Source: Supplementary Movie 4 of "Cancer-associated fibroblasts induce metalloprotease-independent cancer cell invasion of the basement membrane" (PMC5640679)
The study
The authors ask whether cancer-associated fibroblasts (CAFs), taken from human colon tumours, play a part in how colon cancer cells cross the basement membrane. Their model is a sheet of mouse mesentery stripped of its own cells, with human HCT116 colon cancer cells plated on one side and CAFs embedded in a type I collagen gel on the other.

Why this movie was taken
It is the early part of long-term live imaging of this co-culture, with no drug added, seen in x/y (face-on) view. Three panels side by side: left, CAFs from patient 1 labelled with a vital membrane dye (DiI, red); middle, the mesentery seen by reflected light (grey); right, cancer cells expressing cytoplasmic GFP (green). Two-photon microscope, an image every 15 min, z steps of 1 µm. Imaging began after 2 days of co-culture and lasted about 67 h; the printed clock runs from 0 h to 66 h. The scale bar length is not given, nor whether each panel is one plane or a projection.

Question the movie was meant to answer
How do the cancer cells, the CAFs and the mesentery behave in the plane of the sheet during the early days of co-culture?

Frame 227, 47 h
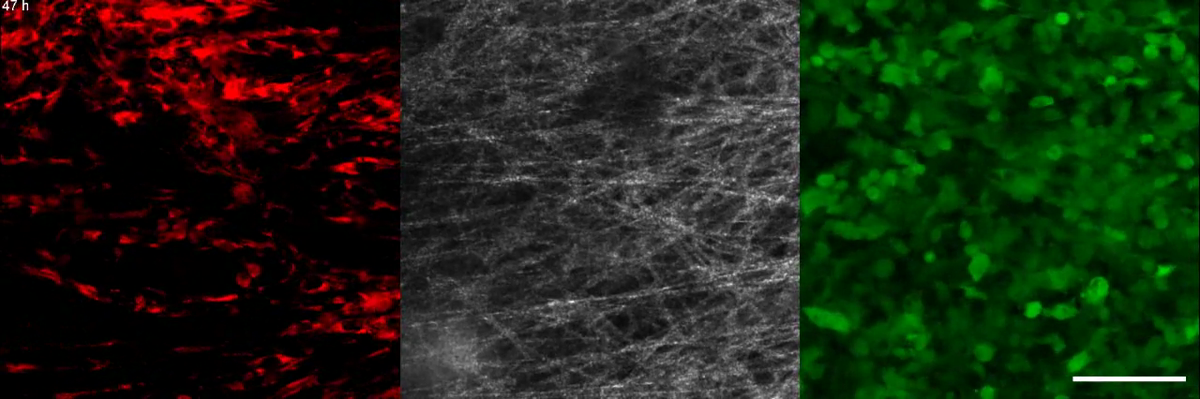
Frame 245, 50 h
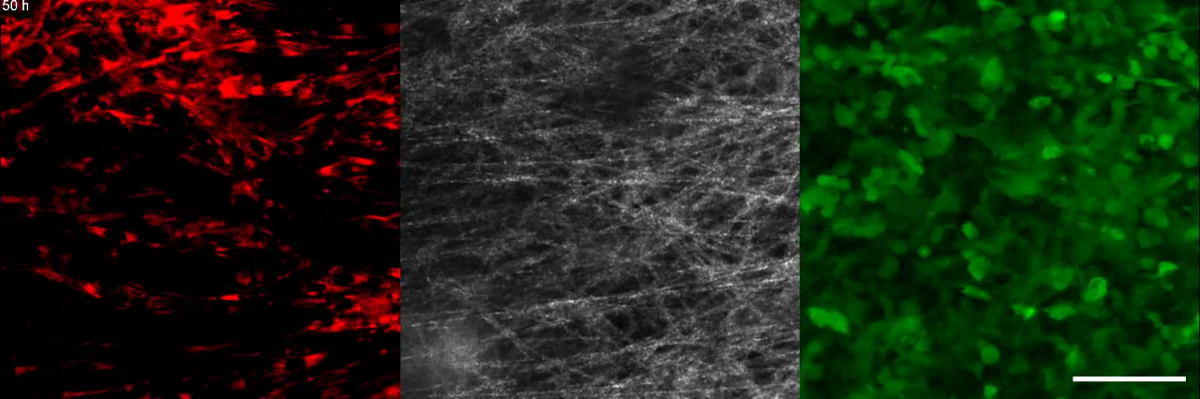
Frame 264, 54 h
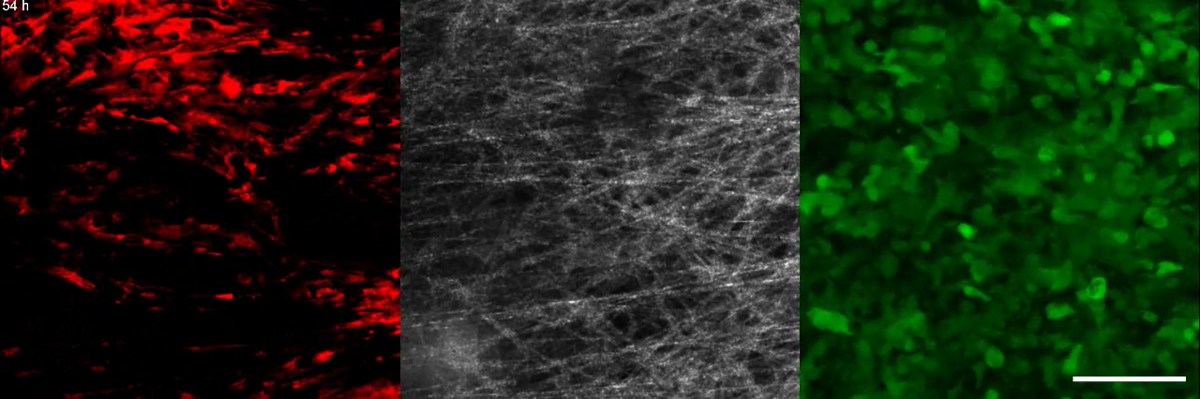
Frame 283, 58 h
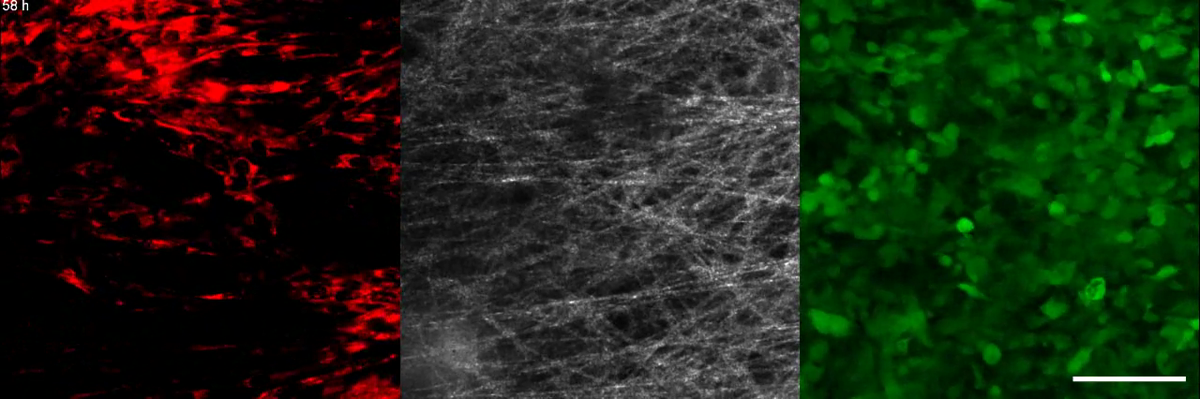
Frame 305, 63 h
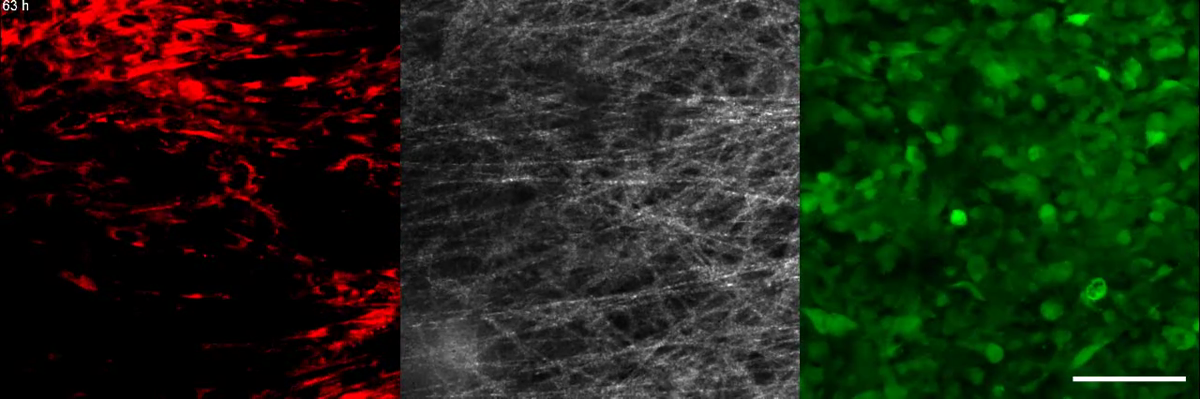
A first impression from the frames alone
The dim patch in the mesh may travel with the brightest CAF and refill behind it. Seen: the patch is darkest near the very bright CAF around 47-50 h. When that CAF slides toward the cluster (56-63 h), the darkest part also seems to lie farther toward the cluster, while fibres show again where the patch had been. Inference: whatever causes the dimness moves with the cell and is reversible. This fits optical shadowing by a thick cell, or elastic local pressing of the mesh, better than matrix being removed. The notes treated the patch as fixed and did not test whether it moves.

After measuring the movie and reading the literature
Dim mesh patch moves with one bulky fibroblast
In one movie, most of a dark patch in the basement-membrane mesh slides along with one bulky fibroblast and the same fibres reappear in place behind it, so the fibres were not destroyed there; the cell blocking light is the likeliest but untested cause.

The cause is untested: no height map, second-harmonic image or view from the other side exists for this site. What follows is one CAF, in one movie.

The dim patch does travel, for the most part. The brightest CAF rests near x=226 until about 57 h, then slides about 33 px left, more than its own width. In 12 of 12 measuring choices the dimmest part of the mesh goes with it. Behind it the mesh returns: reflectance rises from 0.46 to 1.03 of the field, contrast from 0.18 to 0.75. Near this CAF, 20 of 22 small blocks brighten when red leaves and 13 of 14 darken when red arrives; time-shifted controls do not.

What returns is the old mesh. Its fine pattern at 64 h matches 19 h about as well as control areas match (0.75; controls 0.70-0.91). While dim, the site still carries the same pattern faintly, and fibres shift by 0.3 px or less. So matrix removal at this site is very unlikely.

The account has limits. The patch has several lobes and is wider than the CAF. One lobe darkened while the CAF stood still, and a remnant did not follow. The destination was dim before arrival, and its centre was not darker afterwards. Fainter, out-of-focus bodies lie there.

I favour light lost in the bulky cell group (65%). Elsewhere in the field reflectance also falls as red rises, by 4% to 17%. But this does not make a rule for all CAFs: far from this cell, 44 of 67 departures and 54 of 91 arrivals fit, and at a stricter red level only 10 of 21 departures do. GFP shows no matching shadow far away (35 of 67). That leaves elastic bending out of plane at about 20%. The inverted microscope fits shadowing, but the side facing the lens is not stated.

Movie 5 is mixed. Under one moving CAF, two newly covered sites dip by 5-13% and recover, yet the starting site grows darker after the cell leaves. Movie 6 was no test.

The paper does not plot or mention this in what I read, including Figs 2, 4, 5 and Supp. Fig. 8. It reports a 30% fall in reflection with CAFs, read as altered matrix. This one example does not overturn that; it shows only that reflection over living cells can fall and recover without loss of fibres. Attenuation shadows are familiar in light-sheet work. The finding is therefore mainly an imaging caution.

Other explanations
1) Local elastic pushing of the mesh out of the displayed plane, springing back; about 22%. For: reversible, follows one bulky cell, little GFP effect elsewhere; single plane or projection unknown. Against: the same texture is still seen while dim, no lateral shift above 0.3 px. Mesh height untested.
2) Sideways spreading of fibres by pulling; about 4%. Against: displacement 0.3 px or less.
3) Matrix removal at this site; about 3%. Against: old fibres return. Not excluded elsewhere: dark columns in Movie 5 do not recover.
4) Display, drift, global focus or normalisation alone; about 6%. Normalisation is likely but cannot by itself move a local patch; control texture is stable.

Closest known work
Nearest: PMC5640679 (opened, source): reflection falls 30% with CAFs, transient gaps near CAFs. Same: less reflection with CAFs. Different: here the loss is reversible and goes with one cell, with fibres kept in place. PMC6168557 (passages opened): attenuating structures cast shadows in light-sheet imaging and harm quantification; same kind of artefact, other method. PMC4909212 (passages opened): reflection imaging of collagen deformed by cells; vertically running fibres are missed, which bears on the bending rival. PMC8308089 (passages opened): ECM microscopy review, no cell shadow in passages read. PMC10618488 (listing only, not opened): contractile CAFs compress cancer cells. Seven searches on imaging and matrix recovery/CAF themes gave no direct match. What is left as new: only the caution, from one example, that reflection over living CAFs can drop and recover without loss of fibres.

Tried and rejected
Per-pixel correlations over the field are weak (red -0.19, GFP +0.21; spatial -0.27). Whole-movie there/away contrast is only 0.55 vs 0.65 (49 of 52 overlapping hourly samples). No causal timing is claimed, since lead/lag disagrees between sites. First Movie 5 analysis (positive red-reflectance link) was spoiled by bleed and replaced (r=-0.14, null -0.08 to 0.08). An out-of-memory script gave nothing. A general shadow under every CAF was rejected as too wide (far events near chance at the stricter level). "One cell carries the whole patch" was rejected.

